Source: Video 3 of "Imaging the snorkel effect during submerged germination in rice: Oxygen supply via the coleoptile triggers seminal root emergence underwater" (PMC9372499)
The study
The authors germinate rice seeds (Oryza sativa cv. Nipponbare) under water in the dark at 26°C, image oxygen around them, and separately follow growth, anatomy and an enzyme of anaerobic metabolism in the embryo.

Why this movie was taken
To map oxygen in the water around germinating seeds under a normoxic atmosphere (air). Seeds are stuck to a planar oxygen optode, in stagnant, deoxygenated nutrient solution with 0.1% agar, filled to 10 mm above them. The optode's red emission depends on oxygen, its green emission is a reference; their ratio gives the colour map: black/dark blue low, through green and yellow to red and white high (0-100% air saturation). Single view with three seeds; the middle one is that of the paper's Figure 4. 'Water level' is labelled. High values on the seeds and coleoptiles (first shoot tissue) themselves are a light-scattering artefact. The paper does not explain the thin white lines crossing the field. Printed clock 80 to 130 h, 201 frames (about 15 min apart); scale bar 10 mm.

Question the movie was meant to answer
How is oxygen distributed around the seeds and coleoptiles, and does this change over time?

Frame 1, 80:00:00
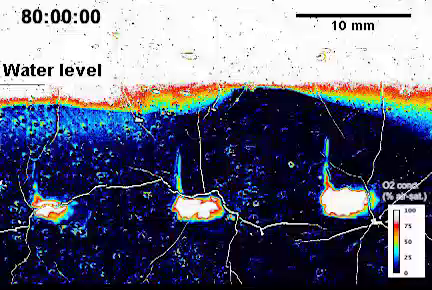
Three rice seeds are germinating in darkness under still, initially deoxygenated water, each sending its coleoptile up toward the air. Oxygen can reach them only by diffusing down from the surface, since agar suppresses mixing, while respiration by embryo and coleoptile draws it down. Rice is known to cope by breaking down starch and fermenting the sugar to ethanol, and by elongating the coleoptile while root and leaf growth are held back; a tip that reaches air can then act as a snorkel. The movie asks how this supply and demand shape oxygen around the seedlings over time.

At 80 h the coleoptiles are roughly 3-5 mm long and all still submerged, their tips several millimetres below the surface. The water around them is near zero oxygen; a steep gradient occupies only the top few millimetres, and between the middle and right seedlings depleted water reaches almost to the surface. Diffusion alone should cross 10 mm within about a day, so if the clock counts from submergence, something is consuming oxygen as it enters, probably the seeds, perhaps microbes too. The high signal on the seeds and coleoptiles is scattering, so their internal oxygen cannot be read. The pale branching lines are unexplained and should not be taken for roots.

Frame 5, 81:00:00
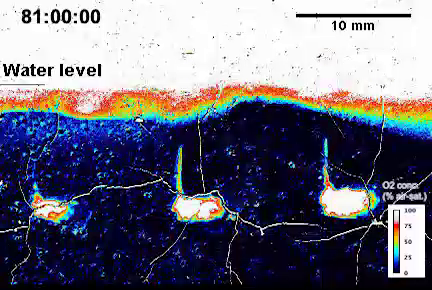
The oxygen supply at the surface was rearranged, but it did not reach the seedlings. Little changed until about 80:15. By 80:30 oxygenated water lay roughly 1 mm deeper above the depleted zone between the middle and right seedlings, while above the left seedling the top layer became lobed, with some formerly saturated water reading lower. Diffusion could cover 1 mm in 15 minutes, but a sudden onset, lobes and local falls in oxygen fit water movement better, perhaps a disturbance or weak convection; the cause is not shown. The pattern then smoothed, as diffusion would do.

The earlier shallow depleted zone therefore should not be read as a settled balance between diffusion and respiration.

Water around all three coleoptiles stays near zero oxygen, so embryo and coleoptile cells probably still depend heavily on fermentation. Any elongation this hour is too small to separate from flicker, and the coleoptiles' changing signal remains a scattering artefact.

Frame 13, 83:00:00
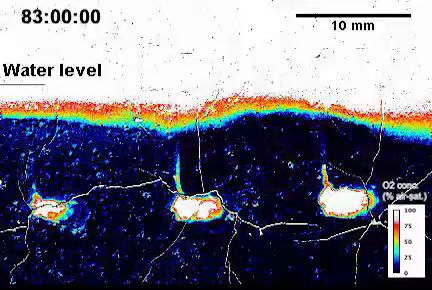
The supply layer sank and was stirred during these two hours, but the seedlings remain in near-anoxic water. At 81:30 a slanting plume of oxygenated water sank beside the middle seedling, reaching nearly 6 mm below the water mark, about as deep as its coleoptile tip. By 81:45 most of the plume had gone, leaving a trough in the gradient that now ends within about 1.5 mm of that tip. A tongue that narrow, come and gone within half an hour, must be moving water rather than diffusion.

Meanwhile the whole layer descended by roughly 0.5-1 mm, mostly between 81:15 and 82:15. Its saturated upper edge sank about as far as its lower edge, so bulk water movement or a falling water surface is likelier than diffusion, which would have broadened the gradient. Between the middle and right seedlings, the top of the depleted zone fell by about 1 mm in all.

Above the left seedling the lobes flattened, and the faint oxygen haze below them dimmed. Respiration by seedling or microbes could have removed that oxygen, though displacement by depleted water would look similar.

The middle and right coleoptiles fade, most clearly near their tips, but faint traces remain: this artefactual signal shows neither shrinkage nor internal oxygen loss, perhaps only changed contact with the optode. No elongation is resolvable.

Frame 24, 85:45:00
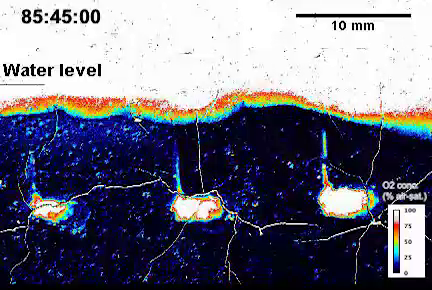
Oxygen has retreated toward the surface over much of the field, so the deeper supply seen at 83 h did not last. At 83:15 a faint plume sank between the middle and right seedlings to about 4 mm below the water mark, and was gone by 83:30. Depleted water there then stood roughly half a millimetre higher than at 83 h, making a sharp step in the gradient. A weaker lobe of oxygenated water extended across that step at 84:45, then withdrew by 85:15. Diffusion alone would smooth such edges, so water movement probably shaped them; respiration by seedlings or microbes could help remove the oxygen, but its share cannot be separated here.

The trough above the middle seedling also became about 1 mm shallower, leaving its coleoptile tip further from oxygenated water. Above the left seedling, lobes reappeared at 85:15, and a faint oxygen haze strengthened below them by 85:45, perhaps carried down by the same movement.

The right coleoptile's signal returned along its upper part, where only a faint trace had remained. This supports changed optical contact, not rapid growth or internal reoxygenation. All three coleoptiles remain submerged in nearly anoxic water.

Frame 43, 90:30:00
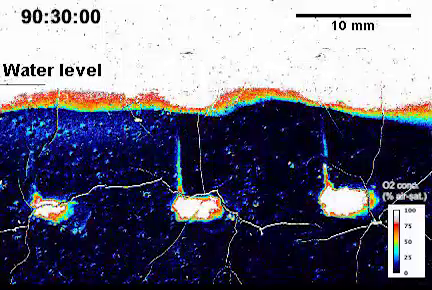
The coleoptiles are probably elongating toward the air while the oxygenated layer thins above them. The highest visible traces of the middle and right coleoptiles have advanced by about 1 mm since 85:45. The right trace reaches higher even as its signal dims after 87:15, so better optical contact alone is a less likely explanation. Known coleoptile growth under low oxygen is mainly cell expansion, supported by fermentation; neither process is visible here.

The lower edge of the gradient rose by roughly half a millimetre over much of the field, and more at the far right. It now lies within about 1 mm of both tips. Respiration by the lengthening coleoptiles could contribute, but microbes or water movement could too, and depletion extends beyond the seedlings.

Above the left seedling, lobes deepened until a small plume sank at 87:15, then flattened by 88:00. The haze below spread and persisted, suggesting that water movement carried some oxygen downward. The left coleoptile's faint signal leaves its growth unreadable.

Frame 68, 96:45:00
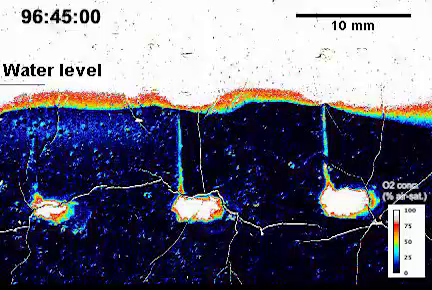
The right coleoptile has reached the lower edge of the oxygen gradient, and the middle one is now within about half a millimetre of it. The right trace ends roughly 1 mm higher than at 90:30, a plausible rate for coleoptile cell expansion. However, it brightened along much of its length between 91:30 and 92:30, so better optical contact may exaggerate the advance. The middle trace faded until about 94:45, then returned taller by 95:45; its tip probably kept growing while out of good contact.

At the right tip, a small notch of depleted water now cuts into the gradient. Respiration by the tip could be drawing oxygen from the water it has entered, but the notch is small, and displaced water or an optical effect at the tissue could look similar.

Elsewhere the gradient changed little, so the earlier thinning has largely stopped. The haze near the left seedling persists. The coleoptiles remain submerged, with no sign of oxygen reaching the water around the seeds.

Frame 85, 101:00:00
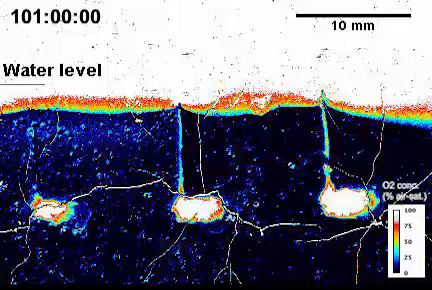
The right coleoptile has pushed through the gradient into near-saturated water, and the middle one has now entered the gradient too. The right tip rose by about 1.2 mm to roughly half a millimetre below the marked water level. From 98:15, low-oxygen water forms a growing peak around it, with the gradient drawn up on both sides. The middle tip gains a similar, smaller cusp by 101:00. Repetition at a second tip strengthens the case for local oxygen uptake, probably by respiring tip cells, though tissue shielding the optode from oxygenated water could contribute. The low signal along the tip itself still cannot give internal oxygen. Nor is there evidence yet of snorkel supply, since water around both seeds remains near zero.

Elsewhere, a lobe with a saturated core sank between these seedlings by 99:00. Between 100:15 and 101:00, the layer between the left and middle seedlings flattened and its saturated edge dropped, while the left haze dimmed, again suggesting water movement. The middle trace's fading and return probably reflects optical contact.

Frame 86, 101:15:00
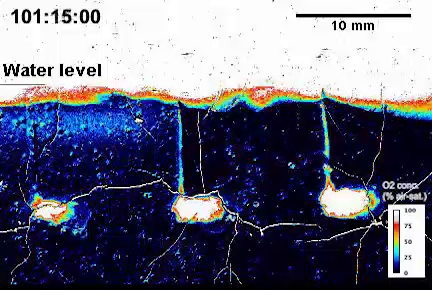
Water movement has abruptly rearranged the oxygen supply, far faster than the coleoptiles could change it by growing. Within 15 minutes the lower edge of the gradient rose by roughly 0.5-0.8 mm across most of the field, including well away from the seedlings, and uneven lobes formed on both sides of the middle coleoptile. Respiration by the seedlings alone would hardly remove oxygen so quickly and widely. A disturbance or convection is likelier, though its trigger is not shown.

Above the left seedling, the haze strengthened into a band of slightly oxygenated water, separated from the surface gradient by a darker layer. Simple downward diffusion would not leave that gap, so displaced water probably carried oxygen there; it stops well above the seed.

Neither the middle nor the right tip advanced resolvably. Their low-oxygen cusps became shallower mainly because depleted water rose around them, so this does not show reduced respiration. Water around the seeds remains near zero oxygen.

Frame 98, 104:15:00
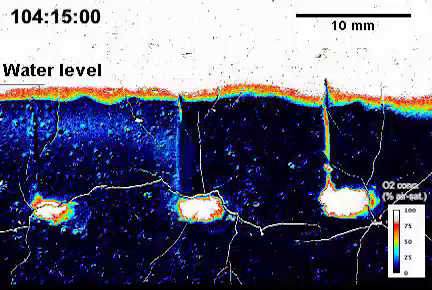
The right coleoptile tip now stands above the marked water level, but it is not yet delivering air. It rose by about 0.9 mm, reaching the mark near 102:45 and standing roughly 0.5 mm above it. The tip itself still reads near zero oxygen, and slightly undersaturated water is drawn up beside it, so a film of water probably still covers it while its cells consume what oxygen arrives. Water around its seed also remains near zero. The brighter shaft below may still be scattering. The middle tip advanced about 0.5 mm, remaining below the mark with a similar low-oxygen cusp.

Between 104:00 and 104:15, oxygen appeared abruptly beside the middle coleoptile, from about 4 mm depth down to the seed. It is stronger on one flank but also faint on the other, and nothing connects it upward to the surface layer, so the coleoptile is a likelier source than a sinking plume. The coleoptile's signal dimmed and the seed's outline changed at the same moment, so the seedling probably also shifted against the optode, and displaced water could contribute.

The surface lobes between the left and middle seedlings had flattened by 101:45, though one had formed again by 102:30.

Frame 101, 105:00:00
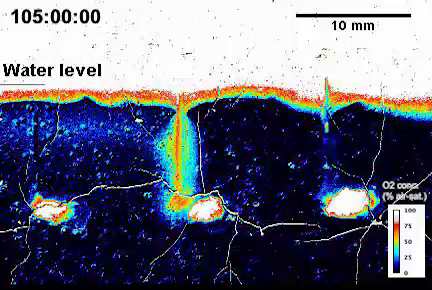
The middle coleoptile has probably begun working as a snorkel, carrying air down to the embryo and leaking oxygen into the water. By 104:30 oxygen borders its whole submerged length, then spreads outward through 105:00, staying highest along the shaft and beside the seed's embryo end. The oxygenated zone is narrow near the surface and broad below, now 3-4 mm across. This fits release along the coleoptile and outward diffusion better than a plume sinking from above. The rice coleoptile is hollow and lets oxygen flow down once it meets the air (PMC7465159), far faster than through water; neither that cavity nor the tip's break into air is visible here.

The tip's near-zero signal clears in the same 15 minutes as release sets in, and its low-oxygen cusp turns into a downward funnel, as supply now exceeds local consumption. Air entering at the tip would explain both.

The right tip, near zero oxygen until 104:45 although it already stood above the water mark, clears by 105:00. Its shaft and embryo end suddenly lose their scattering signal, leaving a faint haze much like the middle seedling's at 104:15. Whether leakage has begun there is uncertain. The left seedling shows no comparable release.

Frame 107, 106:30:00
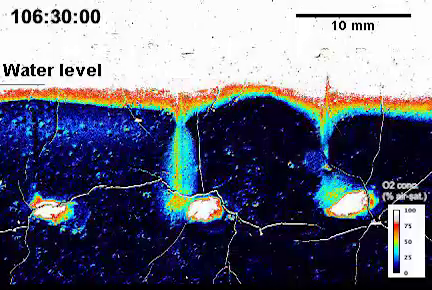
The right coleoptile has probably become a snorkel too. From 105:15 oxygen builds up at its embryo end, forming a zone about 3 mm across by 105:45 that then roughly levels off. Nearly anoxic water still separates this zone from the surface gradient, so the oxygen more likely came down inside the shoot than through the water. The low-oxygen cusp at its tip also turns into a deepening funnel, as at the middle seedling. This settles the doubt at 105:00 in favour of leakage, although the seed's changing outline suggests altered optode contact as well. Release began more than two hours after the tip reached the water mark, but within half an hour of the tip's own near-zero signal clearing. The delay therefore probably lay in air entering the tip, not in oxygen being respired on the way down.

The middle coleoptile's oxygen zone has narrowed and dimmed. Reviving aerobic respiration in the embryo could be taking more of the supply, but weaker inflow or contact could look similar.

A faint, sharply round patch beside the right shaft stays fixed in size from 105:30, perhaps a gas bubble like those that cling to seeds and shoots in the authors' separate infrared time-lapse. The left seedling still shows no release.

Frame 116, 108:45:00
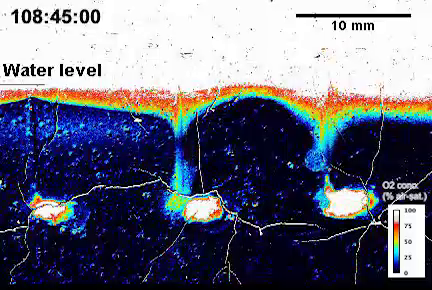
The oxygen leaked by both snorkelling seedlings is shrinking back toward the embryos, probably because reoxygenated cells now respire more of what the coleoptile delivers. Around the middle coleoptile the zone narrows and dims, and from 107:30 a nearly anoxic neck cuts it off from the surface funnel. Yet oxygen persists along the lower shaft and embryo end. Diffusion crosses a millimetre in minutes, so a leftover pool should have dispersed; continued internal supply is likelier, although scattering may contribute at the embryo. The upper shaft should hold more oxygen than the base, so the neck may mark a less leaky stretch or one away from the optode. Weaker inflow remains possible.

The right embryo's zone shrinks mostly by 108:00, but the seed's spreading scattering signal covers part of it, so contact changed too. Its surface funnel deepens meanwhile, so funnel depth alone does not measure leakage at the embryo. The round patch brightens as the funnel reaches it, consistent with a bubble taking up oxygen. The left seedling still shows no release.

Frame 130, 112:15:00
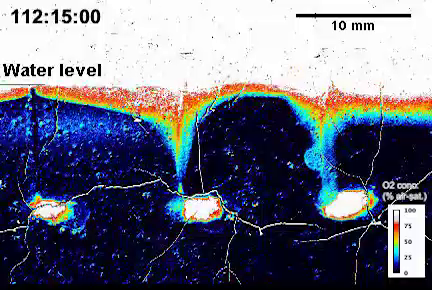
Both snorkelling coleoptiles now leak oxygen in the pattern expected of a tube supplied from the air, highest near the surface and falling toward the embryo as tissue respires and oxygen escapes along the way. At the middle seedling, the funnel pushes steadily down the shaft at about 1 mm per hour, roughly 3.5 mm deeper by 112:15. The older zone around the lower shaft collapses by 110:00, and oxygen at the embryo end dims. The widening funnel argues against failing inflow at the top, so more oxygen is probably respired or lost before reaching the base. The neck at 108:45 was therefore temporary, though why the early leakage was broadest below remains unclear.

At the right seedling, the funnel joins the embryo's oxygen zone from about 110:00, as the lower shaft's scattering signal disappears, so changed contact may have helped reveal it.

The left coleoptile is probably the dark vertical streak now ending in a sharpening low-oxygen cusp, which rose about 0.9 mm to just below the water mark. That resembles the other tips before release; none is visible here yet.

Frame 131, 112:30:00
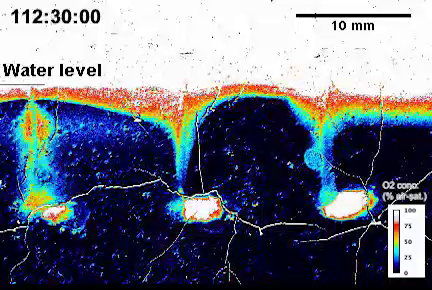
The left coleoptile has almost certainly broken into the air and become the third snorkel, oxygenating the water along its whole submerged length, about 9 mm, within 15 minutes. Diffusion through water would need hours to carry oxygen that far, but seconds to minutes through gas-filled spaces, the probable internal route. Sideways, oxygen has spread about 1.5 mm from the shaft, as diffusion in water allows. Nearly anoxic water still separates the flanks of this zone from the surface layer, arguing against a sinking plume.

The dark streak is now confirmed as the coleoptile's path, and its tip cusp has vanished. The tip's low-oxygen signal cleared in the same 15 minutes as release began, much as at the middle seedling, while the right tip cleared just before its release. This repetition points to air entry at the tip as the trigger, though the break itself is not visible.

Oxygen is highest beside the upper shaft and again at the embryo end, so leakiness may vary along the shoot. The seed's scattering area also shrank, so it probably shifted, and altered contact may contribute. The other two seedlings barely changed, so this was a local event.

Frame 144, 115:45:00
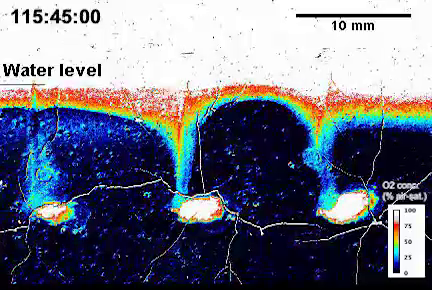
The left seedling is now repeating the sequence seen at the middle one: a burst of leaked oxygen, then a retreat toward the embryo. The zone around its coleoptile was strongest near 113:00, then dimmed, slowly at first and faster after 114:00, starting from the top. Nearly anoxic water now separates its remnant from the surface layer, while low oxygen persists along the lower shaft and embryo end. Diffusion would disperse a zone this narrow within about an hour, so the coleoptile is probably still delivering oxygen. Recurrence favours a shared physiological cause, perhaps reviving respiration in cells that had been fermenting. Yet respiration below does not easily explain why the air-fed upper shaft loses its halo first; lower wall leakiness, partial blockage or lost contact with the optode could contribute, and the seed's scattering area changed again.

The two established snorkels keep supplying oxygen: the middle funnel now merges with the oxygen at its embryo, and the right one strengthens along its upper shaft.

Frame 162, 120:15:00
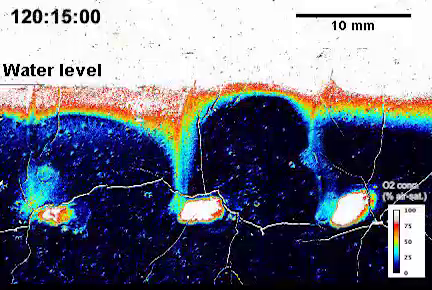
The left coleoptile is almost certainly still delivering air internally: oxygen around its lower shaft and embryo end rebounds between 116:30 and 117:15, peaks near 118:00, then fades. Nearly anoxic water separates this pool from the surface, so a leftover halo could not have replenished itself. Steadily reviving respiration alone does not explain the rebound; supply, wall leakiness or contact with the optode probably fluctuated. Along its tip, a streak of intermediate oxygen rises over the same hours, and a shallow funnel forms there as the left surface layer deepens by about 0.5 mm. Better supply at the tip as the pool rebounds suggests that inflow itself varied.

The right coleoptile now leaks less along its upper shaft, where the funnel's oxygen-rich core retreats about 2 mm. Its lower-shaft oxygen nearly disappears at 117:15-118:00, then partly returns, while the embryo end stays oxygenated. Loss of scattering there by 116:30 shows that contact changed as well. The middle seedling's supply stays steady, reaching its embryo.

Between the middle and right snorkels, depleted water still fills the gap and rises about 0.3 mm, so the coleoptiles oxygenate their immediate surroundings, not the bulk water.

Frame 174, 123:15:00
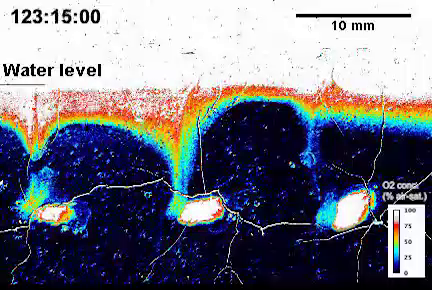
The left coleoptile is now repeating the middle one's next step: its air-fed upper shaft is leaking again, from the top downward. The shallow funnel deepens steadily by about 3.3 mm, close to the middle funnel's earlier rate, with near-saturated water following down its core. Oxygen diffusing through water could cover that distance in three hours, but would not stay so tightly along the shaft, so the coleoptile is the likelier source. Recurrence favours a shared cause over chance contact, probably rising internal supply or wall leakiness; neither is visible.

The pool below narrows and loses its upper part, yet its embryo end brightens by 121:45, suggesting that air still reaches the embryo. Less than 1 mm of depleted water now separates pool and funnel.

The right shaft's halo fades while its embryo end stays oxygenated, so leakage along the shaft does not simply track delivery. The middle seedling is steady. Surface layers between seedlings deepen by about 0.5-0.7 mm, reversing the earlier rise between the middle and right ones.

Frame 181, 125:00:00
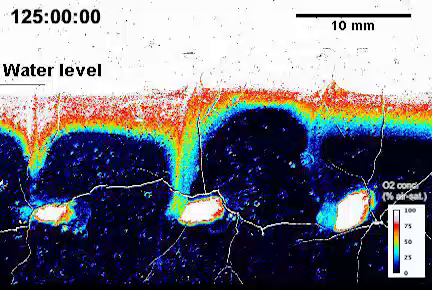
The left seedling continues along the middle one's path. Its funnel of leaked oxygen advances about another 1.5 mm down the coleoptile, while the older pool around the lower shaft collapses to a faint patch at the embryo end. The pool shrinks faster than the funnel advances, so the depleted stretch between them widens to nearly 2 mm. The middle seedling also lost its lower pool as its funnel descended. Respiration near the embryo may be taking more of the incoming air, but reduced delivery or lower wall leakiness would look similar.

The right shaft's remaining halo below the round patch fades almost completely, yet its embryo end stays oxygenated. The middle seedling still has oxygen along its whole shaft.

Between 124:30 and 125:00 the surface gradient dropped by roughly 0.3-0.5 mm across much of the field, and the layer between the left and middle seedlings flattened. Its saturated upper edge sank as well, so water movement or a falling water surface is likelier than diffusion or coleoptile leakage.

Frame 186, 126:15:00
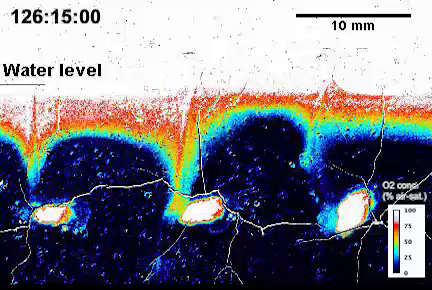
The right coleoptile's upper shaft is leaking oxygen again, reversing the fade of recent hours. From about 125:15 its funnel brightens and widens down to the round patch, which brightens with it, while water along the lower shaft stays nearly anoxic and the embryo end stays oxygenated. The recent drop of the surface layer may have helped, but a narrow, strengthening column along the shaft points to renewed supply or a leakier wall. The seed's lower edge also changed, so altered optode contact may contribute.

The left funnel descends by roughly another 0.8 mm, and the middle funnel's oxygen-rich core extends downward as its halo widens. Between the middle and right shoots, the gradient deepens by about 0.7 mm and its edge softens, as diffusion from the surface and both shafts would do.

Below the middle seed, a faint patch of oxygen centred about 3.5 mm under its lower edge strengthens well away from any other supply, and its lower end extends downward by about 0.7 mm. It could be leakage from a newly growing root fed through the snorkel: in the authors' separate infrared time-lapse, a root appeared within hours of a coleoptile reaching air and grew roughly half a millimetre an hour. No root is resolved here, however, and an optode artefact beside the pale line remains possible.

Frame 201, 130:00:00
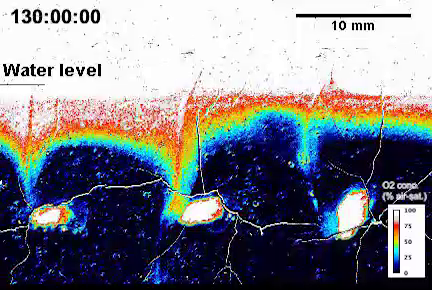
The middle seedling is probably growing a root on air delivered through its coleoptile. Since 126:15 the oxygen patch below its seed has shifted down by roughly 0.5 mm at its centre and nearly 1 mm at its upper end, while its lower end has reached the edge of the imaged field, so its full advance cannot be seen. A faint trace has strengthened just below the embryo end but stops short of the patch. Steady descent makes an artefact less likely, although the root itself is still unresolved. Rice roots in stagnant conditions form a barrier to oxygen loss, which carries more oxygen to the tip (PMC7412225); leakage near the tip would fit a descending patch. In the authors' infrared time-lapse, roots grew under air but not under an oxygen-free atmosphere, even where the coleoptile had emerged.

The left funnel advances about 1 mm as a thin, weak taper that now reaches the embryo end, while the older patch beside the embryo has faded away. The right shoot's upper column weakens slightly until about 128:00, then recovers past the round patch. A narrow streak also brightens on its lower shaft, by local leakage or optode contact, as the column shifts sideways and the seed tilts.

Oxygen spreading from surface and shafts softens the depleted domes between seedlings, yet most deeper water stays near zero: the snorkels serve the plants and their immediate surroundings.

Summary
Submerged rice seedlings escape oxygen shortage by raising a coleoptile to the air and, very probably, using it as a snorkel. At 80 h all three coleoptiles are submerged and water around the seeds is nearly anoxic, since slow downward supply is outpaced by consumption from seedlings and perhaps microbes. Water movement repeatedly reshapes the surface gradient, with sinking plumes at 81:30 and 83:15, without relieving the seeds. The middle and right coleoptiles lengthen, presumably on fermentation, and enter the gradient by 96:45-101:00. Oxygen then appears along the middle coleoptile from 104:15-104:30, at the right embryo end from 105:00-105:15 and along the left coleoptile at 112:30. Each release comes as, or just after, the tip's own low-oxygen signal clears; the right tip stood above the water mark for two hours before that, so entry of air into the tip matters more than height. The hollow coleoptile is the likely route (PMC7465159), though neither it nor the breaks into air are visible. At the middle and left seedlings, the early halo retreats before an oxygen funnel descends the shaft at about 1 mm per hour, reaching the embryo end by 115:45 and, weakly, by 130:00. The right shaft's halo fluctuates while its embryo end stays mostly oxygenated.

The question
Oxygen is confined at first to the top few millimetres, with near-zero values around the seeds (80:00, 96:45). Once coleoptiles reach the surface, oxygenated water surrounds shafts and embryo ends (106:30, 115:45), though the left embryo end has little by 130:00, while most deeper water stays depleted. The movie answers clearly that distribution changes over time and becomes centred on the seedlings. The 112:15-112:30 pair is strongest evidence for internal delivery: roughly 9 mm of shaft is outlined within 15 minutes, too fast for diffusion through water. The mechanism is answered only partly: scattering hides internal oxygen, shifting seeds alter optode contact, and three seedlings share one tank without a no-oxygen atmosphere or blocked-coleoptile control for these oxygen maps.

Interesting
1. The middle and left seedlings release a broad burst, which retreats toward the embryo before a funnel descends from the surface. Respiration may revive before supply or wall leakiness increases. The sequence is convincing in two seedlings, its cause uncertain. Oxygen microsensors inside the shoot, respiration inhibitors and sections of gas spaces could separate these.

2. Low-oxygen cusps surround the tips before release (101:00 and 112:15), and clear as, or just before, oxygen appears below (104:30, 105:00, 112:30). Tip cells may consume oxygen under a water film until air breaks in. The coincidence recurs in all three seedlings, but tissue could shield the optode. Microsensor profiles beside living, killed and inert tips, with high-speed imaging of the tip at the surface, would test this.

3. An oxygen patch below the middle seed appears near 125:00 and creeps down to the edge of the field by about 128:00. A new root may be leaking oxygen near its tip, implying that snorkel supply restarts root growth. Confidence is modest, from one seedling with no root resolved, but in the authors' infrared time-lapses roots grew only under air. Paired infrared imaging, then cutting or sealing the coleoptile, would test it.

